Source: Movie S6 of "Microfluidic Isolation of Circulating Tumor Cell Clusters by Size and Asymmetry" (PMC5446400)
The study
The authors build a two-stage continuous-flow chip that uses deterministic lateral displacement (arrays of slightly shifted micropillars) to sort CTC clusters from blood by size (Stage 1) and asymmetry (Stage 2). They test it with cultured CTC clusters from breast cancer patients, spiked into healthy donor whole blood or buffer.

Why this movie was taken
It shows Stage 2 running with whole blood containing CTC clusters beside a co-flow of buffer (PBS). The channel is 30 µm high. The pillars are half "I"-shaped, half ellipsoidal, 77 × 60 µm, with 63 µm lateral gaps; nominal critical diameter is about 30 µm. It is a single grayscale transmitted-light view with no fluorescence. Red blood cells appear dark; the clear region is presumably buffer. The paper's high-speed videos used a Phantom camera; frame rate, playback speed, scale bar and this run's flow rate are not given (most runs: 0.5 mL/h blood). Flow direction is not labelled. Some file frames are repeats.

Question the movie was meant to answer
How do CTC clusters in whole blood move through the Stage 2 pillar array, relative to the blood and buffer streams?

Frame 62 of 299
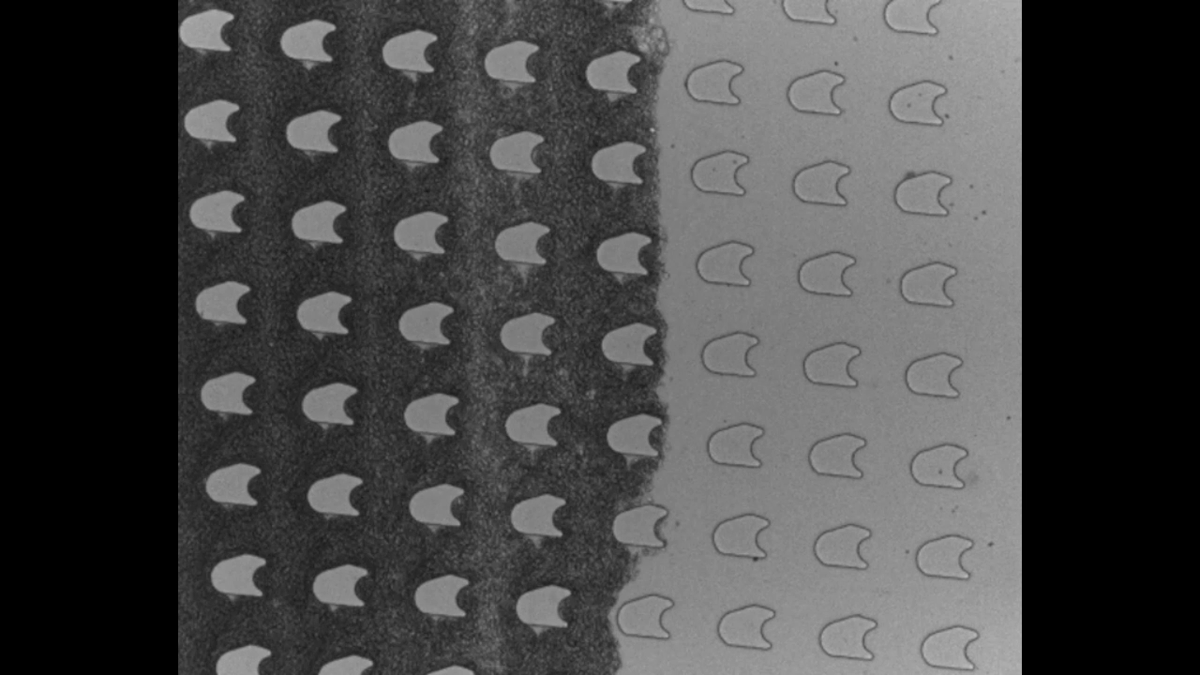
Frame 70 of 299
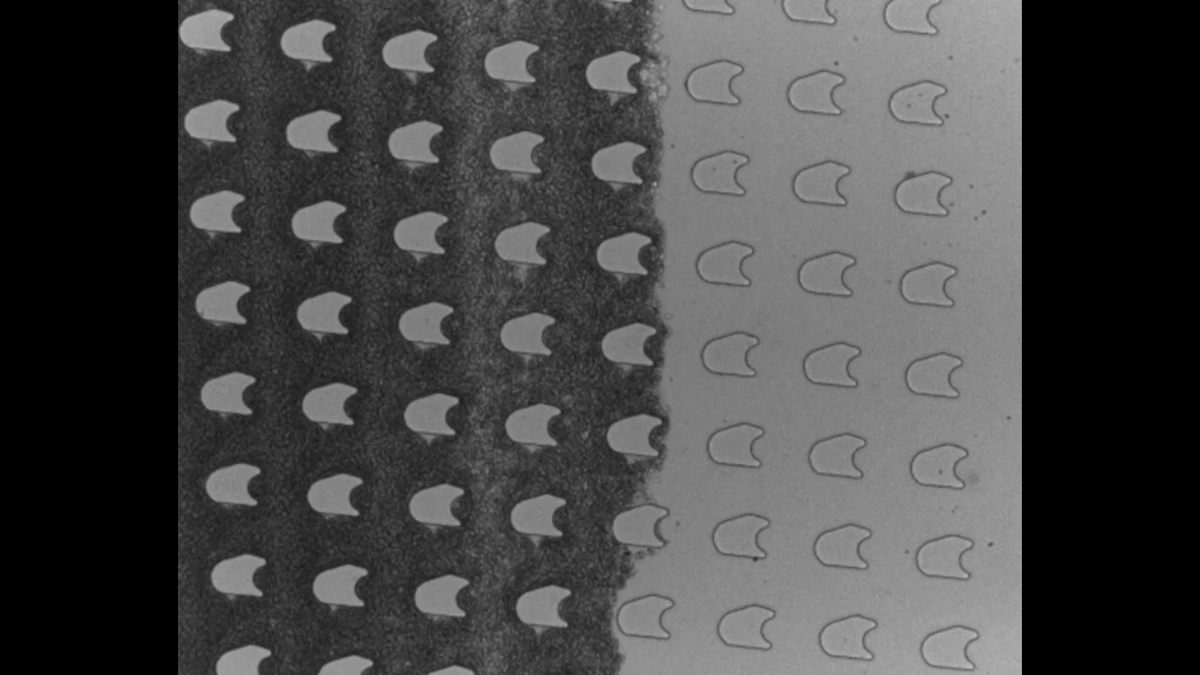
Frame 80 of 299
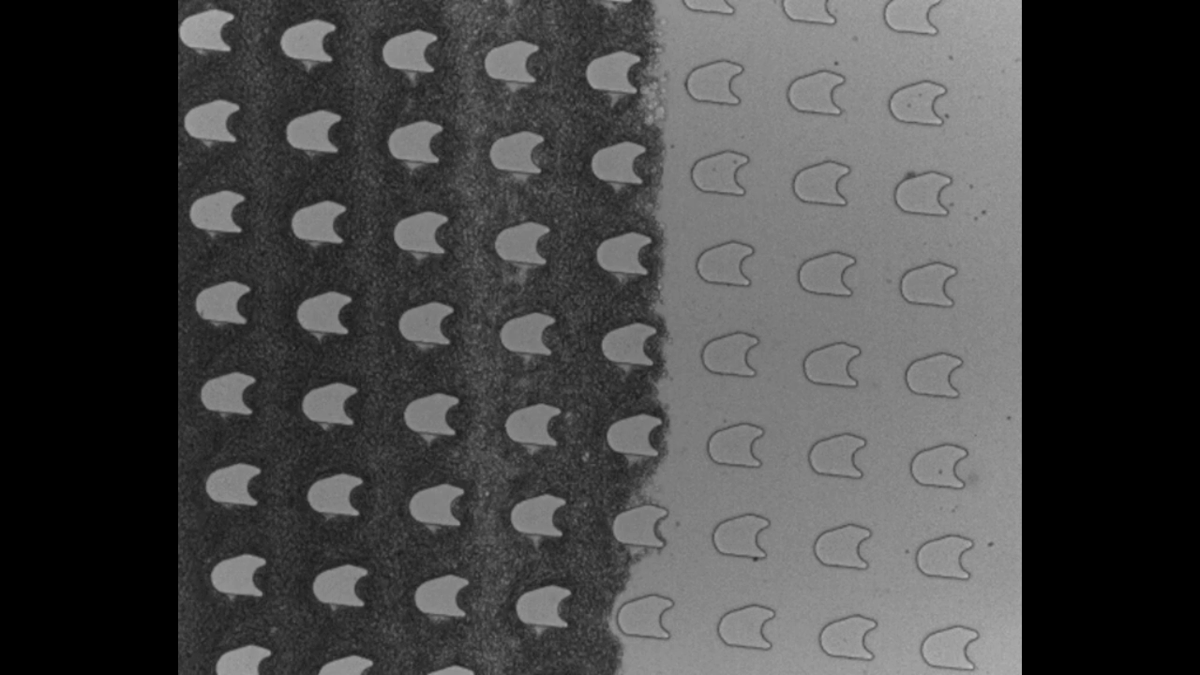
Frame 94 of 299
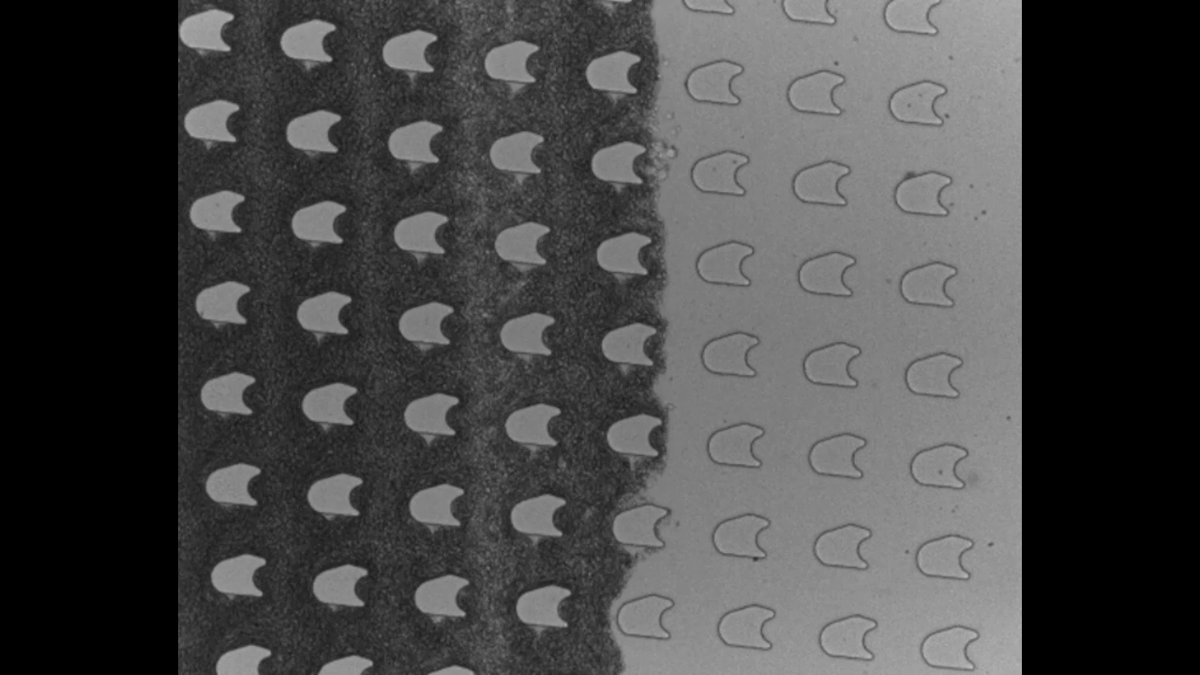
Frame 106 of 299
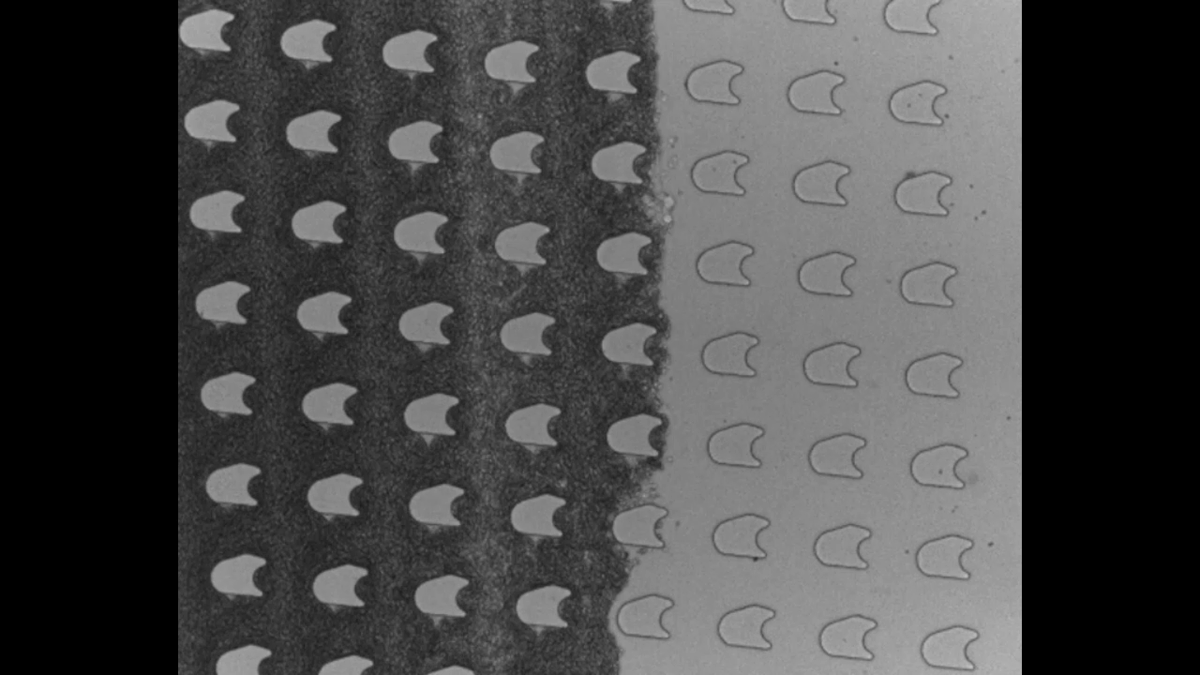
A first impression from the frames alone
The second cluster and the small pale object travel much more slowly than the first cluster past the same pillars. Seen in frames: the first cluster leaves pillar 1 near frame 80 and pillar 7 near frame 217, about 23 file frames per row, including early rows where it was still partly in blood. The second probable cluster leaves pillar 1's downstream tip near 242 and pillar 2's near 285, about 43 frames per row. The smaller pale object goes from pillar 2's groove (242) to pillar 3's groove (299), about 57 frames per row. Images update about every 6 frames, so these are coarse, but the difference is near twofold or more. Inference: objects deeper in blood, or hugging the pillar and its groove, ride slower and more viscous fluid, while a larger group has its center held out in faster fluid. Residence time and shear exposure would then depend on size and on which side of the margin the cells ride. A drop in pump flow late in the run, or altered playback, is the main rival.

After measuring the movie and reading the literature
Cells nearer the posts move more slowly
In a blood-sorting chip, two small pale objects riding close to the posts moved at about half the average speed of one larger tumour cell cluster held further out (about 0.6 of it past the same posts) while the blood flow stayed steady, but why they were slower is only partly tested.

The chip moves tumour cell clusters sideways out of blood by making them bump along notched pillars. In Movie S6 one large cluster does this, followed in the same margin lane by a smaller pale group and a small pale object. The first reader noted that the followers take about twice as long per row.

What could not be tested comes first. There are no raw time stamps, buffer particles could not be tracked reliably, and only three objects are available, so size, position and surrounding fluid cannot be separated.

The speed difference is real: 2 of 2 followers are slower. Tracks give 23.4, 12.0 and 10.6 px per image, or 23, 46 and 51 file frames per row. Past the same first two pillars the ratio of first to second cluster is 1.6, not two; the rest comes from the first cluster speeding up from 18.7 to 25.0 as it leaves blood. Images arrive every 6 frames almost without exception.

A falling pump is very unlikely. Red cells in 4 of 4 blood lanes move at 13, 16, 24 and 21 px per image both before and after frame 218. The margin lane drops to 14 while the second cluster is in view and returns to 21 afterwards; this may be the cluster's own image or truly slowed blood.

Position is the best single explanation, but a partial one. Red cells in the margin lane go from 3-5 px per image at the pillar edge to 23 about 35 µm further out. This gives the right order for 3 of 3 objects but the right speed for only 1: the second cluster is predicted at 11.1 and moves at 12.0, while the first cluster (13.6 predicted, 20.7 measured) and the small object (6.9, 10.6) are faster than predicted. Lower viscosity on the first cluster's buffer side probably helps it (inference). Being in blood is not enough to be slow: a lane wholly in blood reaches 24.

Movie S5 repeats the contrast, not the explanation. Two clusters in buffer move at 17.2 and 18.0 px per image and one pale cluster in blood at 7.2, yet that one is near mid-lane, where red cells just ahead run at 18. It lags its own lane; why is untested, and the slowing of blood behind it is marginal.

The paper says viscous blood moves more slowly than buffer and models streamlines; I found no cluster speeds. The nearest work opened, on hydrodynamic chromatography in slanted pillar arrays, already explains why larger objects escape slow near-wall fluid. The result is a real, fairly ordinary effect in a new setting. Different transit times are seen; different shear or damage is not.

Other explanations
(1) Pump slowed or playback changed: about 3%. Against it: constant image spacing and 4 of 4 blood lanes unchanged. Not checked: time stamps and buffer particles. (2) Size alone (a bigger object's centre is held further out): cannot be excluded; in S6 size and position rank the same way. Against size as a simple rule: the long clump in blood in S5 (about 80 x 25 px by eye) is the slowest object. (3) Blood versus buffer viscosity: likely contributes (about 50%); S5 fits it (1 in blood slow, 2 in buffer fast). Against it as sufficient: red cells in a lane wholly in blood reach 24 px per image, as fast as the first cluster. (4) The object drags on walls or pillars, or slows its own lane: not excluded for S6, since margin texture drops to 14 while the second cluster is in the window, although the cluster's own image may cause that. In S5 the cluster clearly lags red cells ahead in its lane, 7.2 vs 18. (5) Adhesion to the groove: under 10%; tracked positions of both slow objects keep advancing.

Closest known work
PMC12177873 (opened by keyword): hydrodynamic chromatography combined with DLD; finite particles are excluded from slow near-wall fluid, so larger ones generally travel faster, including in slanted pillar arrays. Same principle; differs in being theory for single spheres without blood, with differences of 5-10% of eluent velocity quoted for ordinary pillar arrays. PMC6110767 (opened by keyword): µPIV velocity profiles in lateral displacement devices, no cells. PMC5446400 (source, opened): blood slower than buffer stated, not measured for clusters. What is left as new: only measured speeds of three objects in one blood run and three in another. PMC11946269 and PMC9145823 were seen in search results only, not opened.

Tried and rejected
Buffer-particle speed by correlation (peak stuck at zero) and by blob triplets (broad, chance-dominated): no result claimed, so the reader's buffer test remains undone. Wide correlation windows locked on slow cells between successive pillars (1-3 px per image), so narrow tilt-corrected strips were used. Lower margin rows, and short time windows at row 2, gave unstable peaks and are not used. An apparent 25-30% late slowing of the margin lane is against a perfectly steady margin; at row 1 it recovers to 21 after the second cluster passes, so it is local, but I could not tell slowed blood from the cluster's own image. Positive control: correlation over the first cluster gives 18-21 px per image at x 650-655 against 19.5-20.7 tracked. S5 buffer-cluster tracks follow the point of greatest contrast and jitter; their slopes are usable, single steps are not.

